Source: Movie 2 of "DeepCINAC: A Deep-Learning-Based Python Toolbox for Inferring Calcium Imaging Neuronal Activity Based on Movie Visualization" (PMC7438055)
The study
The authors film neurons in the hippocampus of living mouse pups by two-photon calcium imaging. They build a graphical interface for marking calcium transients by eye, and a deep-learning classifier that infers each cell's activity directly from the movie.

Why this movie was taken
It is an example of the raw recordings the method has to deal with. It shows the CA1 region of a 7-day-old pup in vivo, through a cranial window. In the general methods, neurons express the calcium sensor GCaMP6s (brighter when calcium rises) from a virus injected into the brain ventricle at birth, and the pup is head-fixed; the caption does not repeat this. Single greyscale panel, no printed clock or scale bar. Field of view 100 × 100 µm; frame rate 8 Hz, played 10 times faster than real time. Many frames in the file are repeats (about 379 distinct of 1516), so exact elapsed time is unsure.

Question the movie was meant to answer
How does the fluorescence of individual cells in this field change over time, and how do cells compare with one another?

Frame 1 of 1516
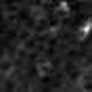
These are neurons of hippocampal CA1 in a living week-old pup, where pyramidal cell bodies pack tightly, with scattered interneurons among and around them. When a neuron fires, voltage-gated channels let calcium into the soma. GCaMP6s, presumably the sensor here, binds it and brightens, then fades over a second or more as the cell clears calcium, so closely spaced spikes merge into one transient. In other work at this age, CA1 activity is intermittent, with quiet spells broken by synchronous bursts, many following the pup's own twitches. The recording will show which cells brighten, how often, and whether together, in tissue so crowded that neighbours' signals overlap.

At this moment most of the population looks quiet. Faint cytoplasm forms a dim mesh around dark spots several micrometres wide, probably nuclei, from which GCaMP is usually excluded. One elongated cell at the field's edge far outshines the rest, a second cell is moderately bright, and a weak partial ring in the lower centre looks like cytoplasm around a nucleus. The brightest cell may be in a transient, but strong sensor expression or chronically high calcium would look the same in one frame; a subsequent decay would favour a transient. Its elongated shape hints at an interneuron without establishing it.

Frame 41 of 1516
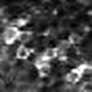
The population moved from scattered firing to a shared burst. At first one or a few neurons brightened at a time: the elongated cell at the edge had largely faded as others lit elsewhere, then two neighbouring cells in the left-centre, then an adjacent cell. Now many somata across the field are bright together, some touching and some tens of micrometres apart, while others stay dark.

Several cells lit as rings around dark nuclei that were already in the same places, so calcium entry into their cytoplasm explains this better than the tissue shifting in focus. Shared synaptic drive, perhaps feedback from a twitch, probably recruited them, as in other work at this age; no movement or electrical record here tests that. Crowded cells may also borrow light from neighbours.

The elongated cell's decay now favours a transient over chronically high calcium. The uncertain time base prevents measuring its rate.

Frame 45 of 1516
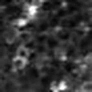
The shared burst is over, and the neurons it recruited are clearing their calcium while a different few fire. The large cell at the left edge fades in steps, whereas the central cluster and the left-side cell with a triangular outline dim sooner, perhaps because they held less calcium or peaked earlier. Several outlines persist faintly in place, so decay explains this better than loss of focus.

Firing has become sparse again. Cells at the right edge flared as the burst waned, then faded. Now a neuron near the top left and a pair at the bottom edge are bright, and a cell just below the left-side triangular one, only faintly bright during the burst, lights as a ring around its nucleus. These late cells probably have separate inputs or intrinsic firing. One compact upper-left cell stayed bright throughout, suggesting repeated spiking, slow clearance or high baseline fluorescence.

The central cells lost more than half their signal within about three file frames, roughly 0.4 s if each were one 8 Hz recorded frame. That is brisk for a slow sensor such as GCaMP6s, so the file may skip recorded frames.

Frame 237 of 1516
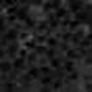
The population has returned to quiet after a second, longer spell of shared firing. Once the first burst drained away, only isolated cells fired, including one near the right edge with a short process, perhaps a dendrite, which relit before it faded. Activity then rebuilt. A column of touching cells on the left lit first, followed by the left-side triangular cell and cells at the centre and right edge. A broad burst then swept in the lower-centre ring, the lower-right corner cell and many upper-left neurons. After a partial lull, a smaller volley recruited the triangular cell again with the cells above it. Now only faint outlines remain.

The ring-shaped cell below the left-side triangular one took part again after going dark, so it cleared its calcium and could be recruited repeatedly. The grouping of touching cells probably reflects shared input, though overlapping light could exaggerate it. Alternating activity and silence fits the discontinuous firing known in the first postnatal week (PMC9363116).

Several dark nuclei still sit where they did before, so calcium clearance explains the dimming better than lost focus. The compact upper-left cell has also gone dark, which argues against a permanently high baseline there.

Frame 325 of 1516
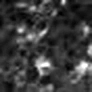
The network has gone from quiet through several small events into another widespread burst, the strongest of this interval. First a left-centre neuron fired alone as a bright ring and cleared its calcium, then single cells fired near the bottom edge and in the lower centre. Next an upper-left ring, a lower-centre ring and a cell near the right edge brightened together and faded. After a lull, the lower-right group lit, followed by a lower-left cell and another at lower right. Now many separated neurons are bright, including a solid triangular cell in the lower centre, the ring-shaped cell just below it and the right-edge cell, so some cells join successive events.

The lower-right group brightened again, but the lower-left cell has largely faded, so recent firing did not ensure its participation in this burst. The recruited set probably reflects which cells shared excitatory drive and could still spike. A slender bright cell or dendrite near the centre now stands out.

Several dark nuclei stay in place, supporting real calcium entry. Horizontal banding through the central cells just before the build-up leaves room for a small movement, perhaps a twitch.

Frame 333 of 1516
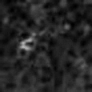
The burst has ended, and firing has passed to a few cells outside it. Most recruited neurons are clearing their calcium: the triangular cell and the ring-shaped cell below it dimmed early, while the lower-right group stayed bright longer before fading. As the burst waned, a cell near the bottom lit as an arc under its dark nucleus, then faded.

A left-centre neuron that had been dim during the burst then fired almost alone, filling a thick ring of cytoplasm around its nucleus. It is already fading, with the side away from the field's centre still brightest, probably because more cytoplasm lies there. Its solitary transient suggests separate input or intrinsic spiking, and shows that missing a burst does not mean a cell cannot fire. Two compact cells, one near the left edge and then one at the upper right, also brightened weakly.

The dark nucleus below the left-centre cell and the slender central structure have held their places, so calcium decay explains the dimming better than lost focus.

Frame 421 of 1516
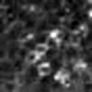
The network has built up from near silence, through an intermediate event, to another widespread burst. A left-edge neuron fired as a ring around its nucleus, stayed bright for a while and then went quiet. The right-edge cell with the short process fired three times, with dim spells between, so it clears calcium and reactivates readily. Shared activity then grew. An upper cell and the left-centre neuron lit first, followed by the lower-centre triangular cell, a ring above it and the lower-right corner cell, and then by an upper-left ring.

Now many cells are active, including the ring-shaped cell, the lower-right group and a very bright central cell. Cytoplasm has lit around nuclei that were already visible as dark holes in the left-centre, which supports calcium entry over a focus change. Shared excitation probably recruited them.

The left-centre neuron has gone dark again, and the triangular cell has mostly faded. Having just fired, they may be temporarily less excitable, or this volley may not reach them. The left-centre neuron fired with other cells in the build-up, so it is not simply cut off from shared drive.

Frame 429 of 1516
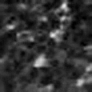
The burst has broken up, and activity is passing between local groups. The ring-shaped cell, the lower-right group and the central cell lost much of their signal together, while a compact upper-left cell flared and faded. Touching neurons in the lower-right corner, dark during the burst, then lit intensely around their nuclei while most others were quiet, and are now clearing that calcium. Their tight timing suggests a shared local input, or perhaps gap-junction coupling, known in immature networks, although overlapping light can exaggerate it.

A third, more scattered set is now active: the triangular cell, a left-centre cell ringing its nucleus, and upper-right neurons whose signal built up gradually. The central cell has brightened again after dimming, so it probably fired anew. The triangular cell is bright while the ring-shaped cell beside it is dark, so even close neighbours are recruited separately. Several left-centre nuclei have held their places, favouring calcium changes over a focus shift.

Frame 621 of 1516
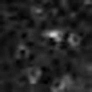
The network has stayed active through further volleys, fallen quiet, produced another full burst and is now in a modest, scattered event. After the earlier burst broke up, groups kept firing in turn: the lower-centre ring, the left-side neuron, then the lower-centre triangular cell with upper-left and lower-right corner cells. Near silence followed, broken by single cells such as the left-edge neuron, the left-side neuron and the ring-shaped cell, each lit almost alone around its dark nucleus.

Activity then rebuilt at the upper left, right edge and lower centre. The left-side neuron fired just before a widespread burst of the triangular cell, the central cell and neighbours along the middle and top. One compact top cell outlasted the rest, suggesting continued spiking, and nearly every soma went dark again.

Now the central cell is bright, with dimmer rings at the right, the bottom edge and around the left-side nucleus. That left-side ring is the decay of a stronger transient moments before, so it is a fading calcium load and does not show a cell firing weakly. Membership again changes from event to event, probably because each cell combines shared drive with its own inputs and excitability.

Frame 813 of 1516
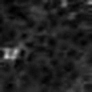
The network has passed through three shared events separated by quiet, and now one left-edge neuron fires nearly alone. The scattered event first grew into a wide burst, taking in a lower-centre column, the central and top-edge cells, the lower-right group and the left-side neuron. After a lull broken by the lower-centre triangular cell, activity rebuilt toward a second burst, in which the left-side neuron lit twice as a complete bright ring alongside the lower-left ring and the lower-right corner cell.

Quiet then left room for solitary transients. The left-edge neuron stayed bright with its neighbour dark, the left-side neuron fired next, and the cell just above lit as it faded. After near silence, a lower-centre group fired. Horizontal smearing of central cells then suggests tissue movement, perhaps a twitch, so the streaks cannot be counted as separate activations. A third, more staggered event followed, ending with upper-left cells and the left-centre neuron.

The neuron now bright touches the left-side cell, whose nucleus is dark and unlit. Each of these neighbours has fired without the other, so borrowed light does not explain their signals and contact alone does not make them fire together.

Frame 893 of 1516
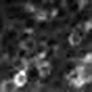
The network has gone from two neighbours firing, through a lull, into another widespread burst. The left-side neuron lit while its left-edge neighbour was still at its brightest, and the two then cleared their calcium together and glowed weakly together again later. They started in succession but overlapped, which suggests partly shared input. Between these episodes a central neuron fired as an isolated ring, and near silence followed.

Tissue smearing then suggests movement. After it, the left-side neuron fired, with the cells above joining, and then a right-edge ring and a lower-centre ring. A brief dip preceded the first burst set, made of the left-centre ring, two top cells and the elongated right-edge cell. That order fits sensory feedback from a twitch recruiting CA1, as at this age in other work (PMC9363116), but one sequence without a movement record cannot establish it.

The lower-left neuron is now the brightest ring, alongside the lower-right group and cells along the top and right edge, while the left-centre ring has dimmed and the left-side neuron is dark. Recruitment is therefore staggered. The left-side nucleus is in its usual place, so these are probably real calcium transients.

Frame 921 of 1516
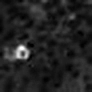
The burst has given way to staggered local firing, and now one left-side neuron fires in a nearly silent field. The lower-left neuron, brightest in the burst, soon faded to a faint outline as two central cells lit. A cell near the top, then one at the right edge, flared in turn, and a weaker, scattered event followed before calcium cleared across the population. The compact upper-left cell reappeared through much of this decline, which suggests repeated spiking or slow clearance.

The neuron now bright fills its cytoplasm around a nucleus that stayed dark and in place throughout, so calcium has entered the cell; a focus shift would not explain it. It was quiet during the burst, so its late transient probably reflects separate input or intrinsic firing. The dim arc at its left-edge neighbour may include borrowed light, but patches there were bright earlier, so that cell was probably active itself. The dark nucleus on the other side has no lit ring, so contact alone does not recruit a cell.

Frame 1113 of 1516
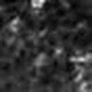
The left-side neuron has been firing in trains, interrupted by one widespread burst, and the network has now reached a scattered, multi-cell event. The neuron cleared much of its calcium and lit again several times in close succession, often with a weaker glow in its left-edge neighbour. It then went dark as activity spread elsewhere: upper-left rings, the lower-centre triangular cell and a very bright top-edge cell, then the left-centre ring with a chain of cells reaching toward the lower right.

As that burst faded, the left-side neuron resumed, firing two further trains in a nearly silent field. Each new rise around the same dark nucleus means fresh spikes on an unfinished decay. It was dark through the burst peak and active on both sides of it, so its firing probably has its own source, either private input or intrinsic spiking, and the neighbour's company hints that part of the input is shared.

That neuron is now dark, its nucleus still in place, while a top-edge cell, an upper-left cell and the lower-right group are active. Horizontal streaking at the right suggests tissue movement, perhaps a twitch, so distorted signals there are poor evidence for individual transients; the top-edge ring is more convincing.

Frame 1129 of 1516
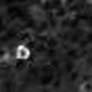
The scattered event grew into a broader, staggered burst, then collapsed, leaving one left-side neuron firing almost alone. As the top-edge cell cleared its calcium, a first set lit: rings at upper centre, lower left and right edge, and a central cell as a crescent. Activity then shifted to the upper right, while the lower-right corner cell brightened strongly; it still glows faintly as it clears calcium. This turnover suggests drive reaching subgroups at different times, though the uncertain time base makes the delays unmeasurable in seconds.

The neuron now bright was dark through the burst and switched on only after it faded, filling the cytoplasm around a nucleus that had held its place. It fired in long trains between events before this burst, so switching on now may be a return to its own rhythm, and need not be a delayed response or a release from inhibition. Its left-edge neighbour glows weakly, as in earlier episodes.

A small, narrow spot at upper left brightened, dimmed and brightened again in place before vanishing; it may be an active dendrite or a thin slice of a soma.

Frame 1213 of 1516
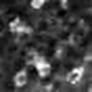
The network has passed from one neuron firing repeatedly, through partial events, into another widespread burst. The left-side neuron brightened again soon after its first transient, cleared nearly all its calcium, then lit as a bright ring three more times, so it kept spiking anew. No broad burst came just before these transients, which favours its own input or intrinsic firing. Its left-edge neighbour glowed weakly with some of them, which is consistent with partly shared input.

A top-edge cell and a lower-centre cell lit and dimmed, followed by cells at the right edge amid streaking that suggests tissue movement. Next the central cell, an upper-left pair and a ring below it brightened, leading directly into the burst. The top-edge and lower-centre cells are bright again alongside an upper-left group and rings at lower left and lower right. This repeated recruitment suggests they receive the shared drive readily, perhaps including twitch feedback. The left-side neuron is dark once more, its nucleus in place, so its absence probably reflects weak coupling to this burst and not lost focus.

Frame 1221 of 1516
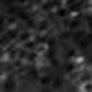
The burst broke up in stages, with a second, smaller set of cells firing before the population fell almost silent. The top-edge cell, the upper-left group and the lower-left ring cleared their calcium first, while the lower-centre cell brightened further and a neuron in the lower-right corner switched on. As the lower-centre cell faded, the ring-shaped cell just above it lit, along with a left-side ring, a compact right-hand cell and a compact upper-left one.

The lower-right ring dimmed with the first set and then lit again around the same dark nucleus, so it probably spiked anew. Such reactivation suggests excitatory drive came in more than one volley, or that local connections re-excited some cells. Refractoriness or inhibition may then have helped end the firing, but calcium signals alone cannot separate these.

The right-hand and corner cells still hold some calcium, and a small upper-right spot has just brightened, perhaps a dendrite or a thin slice of a soma.

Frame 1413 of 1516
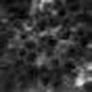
The left-side neuron has fired through most of this interval, in a series of trains between shared events, and the network is now in a widespread burst whose membership is shifting. After the last volley cleared, that neuron lit several times around its nucleus, with a faint strand above it, perhaps a proximal dendrite. A moderate event of central cells, the lower-right corner cell and an upper-left ring followed. The neuron then fired three more trains, briefly joined by the upper-left ring and the corner cell, then by the cell just above, with smearing that suggests tissue movement during one of them. Its longest bright spell came last.

As it faded, the cell below lit with it, and a lower-centre event spread to the top edge. After a lull, the left-centre ring and a right-hand ring lit, and the burst grew from there. The left-side neuron lit as a full ring early in this burst, so it can be recruited with the population.

Now the lower-right group, top-edge cells and an upper-left crescent are bright, while the lower-centre cell has weakened and the left-side neuron is dim. This turnover suggests staggered drive, though some streaking indicates movement may contribute.

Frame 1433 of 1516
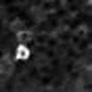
The widespread burst drains away and firing narrows to a few left-side cells, ending with one neuron loaded with calcium in a nearly silent field. That left-side neuron lit again while the lower-right group and top-edge cells were still bright, its second activation within this burst, so it is not excluded from shared events. It dimmed, lit again with its left-edge neighbour, dimmed once more, and now fires far more strongly, probably with a cluster of spikes. Its nucleus held its place, so these are repeated calcium entries.

The cell just above shared the first activation, but brightened strongly again while its neighbour was dim and is now fading. This partial alternation suggests common input combined with separate excitability, or perhaps local inhibition; borrowed light cannot explain opposite changes. Meanwhile a forked central structure flared and faded, possibly dendrites or the cytoplasm of adjoining cells, and a right-hand ring followed weakly.

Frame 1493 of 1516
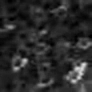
The network passes from one neuron firing in a sustained train into another staggered, multi-cell event. The left-side neuron first stayed loaded with calcium, its ring so bright that the nucleus nearly disappeared, then cleared much of it and brightened again at least three times. These partial rebounds mean new spikes on unfinished decays, and the intermittent company of its left-edge neighbour is consistent with partly shared input. The lower-right corner cell and a bottom-edge cell fired briefly alongside. The neuron then went dark as a central cell and the lower-right group lit.

Now the lower-right group is brighter, joined by a lower-left ring, a right-hand ring, a top-edge cell and a lower-centre arc, while the central ring has faded. The left-side neuron's nucleus is still in place, so the lower-left ring is a different cell.

Jagged, streaked cell outlines suggest tissue movement, making the fainter new signals less certain. Activity was already spreading before this obvious distortion, so feedback from this movement cannot easily explain how the event began, though an earlier twitch could have been missed.

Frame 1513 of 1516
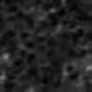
The event peaked, broke into smaller late activations, and has drained back to near silence. A central ring-shaped cell and the neuron touching it below lit intensely alongside the upper-left cell and a diagonal string of somata or processes, while the lower-left ring was already dimming. The ring-shaped cell then faded gradually, while its neighbour lost about two-thirds of its signal over three file frames. Most transients here lose about half in that span, so the difference is modest. Fewer spikes, faster clearance or the horizontal stretching of cells that suggests movement could each account for it.

Two upper-centre cells fired as the main group declined, followed by a right-edge cell almost alone, suggesting delayed drive or separate inputs. Only faint left-edge spots, a weak lower-right ring and that fading right-edge cell remain. The lower-left and lower-right nuclei have held their places, favouring calcium clearance over lost focus.

Across the recording, neurons join repeatedly but in changing combinations, consistent with shared drive acting on cells with their own inputs and excitability.

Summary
Neurons in developing CA1 admit calcium when they spike, and the sensor, presumably GCaMP6s, brightens in their cytoplasm around a dark nucleus, then fades as calcium is cleared. The population alternated between near silence, firing by one or a few cells, and shared events, as in other work on the first postnatal week (PMC9363116). About fourteen widespread bursts or clusters of bursts occurred, near frames 41, 163, 325, 421 (a long cluster from about 400 to 460), 565, 634, 694, 790, 893, 1006, 1123, 1213, 1405 and 1495. The first was the broadest. Bursts were staggered: some cells faded while others switched on. Quiet returned repeatedly, for example by 237, 604 and 751; it returned briefly at 1513, but several cells are lighting again in the last frame. One left-side neuron became steadily more active, bright in roughly a tenth of the first quarter and nearly half of the last. Shared excitatory drive, perhaps including twitch feedback, probably acts on cells with separate inputs and excitability. Nuclei kept their places throughout, favouring real calcium changes over focus loss, although movement distorted some frames. Images three file frames apart always differed, which argues against long runs of repeats, and a typical transient halved in about three file frames. Frame numbers give order, but not dependable seconds.

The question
Partly. Cells visibly brighten and fade repeatedly, and differ in which events they join. Frames 1, 333, 893, 1213 and 1513 show quiet, a nearly solitary transient, two bursts and a return to quiet. The lower-left ring, lower-centre cells and lower-right group were active at both 893 and 1213. The lower-centre triangular cell was bright in most burst frames and few quiet ones, whereas the left-side neuron was bright in about a quarter of each, so its firing shows little preference for bursts. The left-centre neuron fired alone after the burst at 325, yet joined later ones (886, 1006). Brightness cannot rank spiking between cells, because expression and depth differ. Firing rates in seconds cannot be recovered from this time base, and borrowed light, which inflates apparent burst participation, and movement obscure some assignments.

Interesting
1. A left-side neuron moved from occasional transients, several within or just before bursts (41, 196, 559, 694), to long trains between bursts after about frame 817, while the background and its nucleus stayed steady. Private input, intrinsic firing or a change of excitability could explain it. Confidence is high for the pattern and low for the cause. Test with longer recordings of the original data, then targeted patch recording during synaptic blockade.

2. Touching neurons behaved separately. The left-side neuron and its left-edge neighbour were only modestly correlated in quiet periods; the neighbour fired alone at 337-352 and 706-715, and the left-side neuron at 724 and 1252. The lower-centre triangular cell was also bright while the ring-shaped cell beside it was dark (429). Partly shared input with separate excitability would fit. Confidence is moderate, because solitary firing is hard to blame on shared light. Test with demixed traces, paired recordings and inhibitory blockade.

3. Tissue smearing came before some bursts (those at 790, 893 and 1213), but also without a prompt burst (493, 718, 940) and as events faded (574, 1501), with no consistent lead overall. Bursts may arise with or without twitch feedback. Confidence is low, because twitches were not recorded and smearing is a crude sign of movement. Test with simultaneous limb EMG, and by reducing sensory feedback.

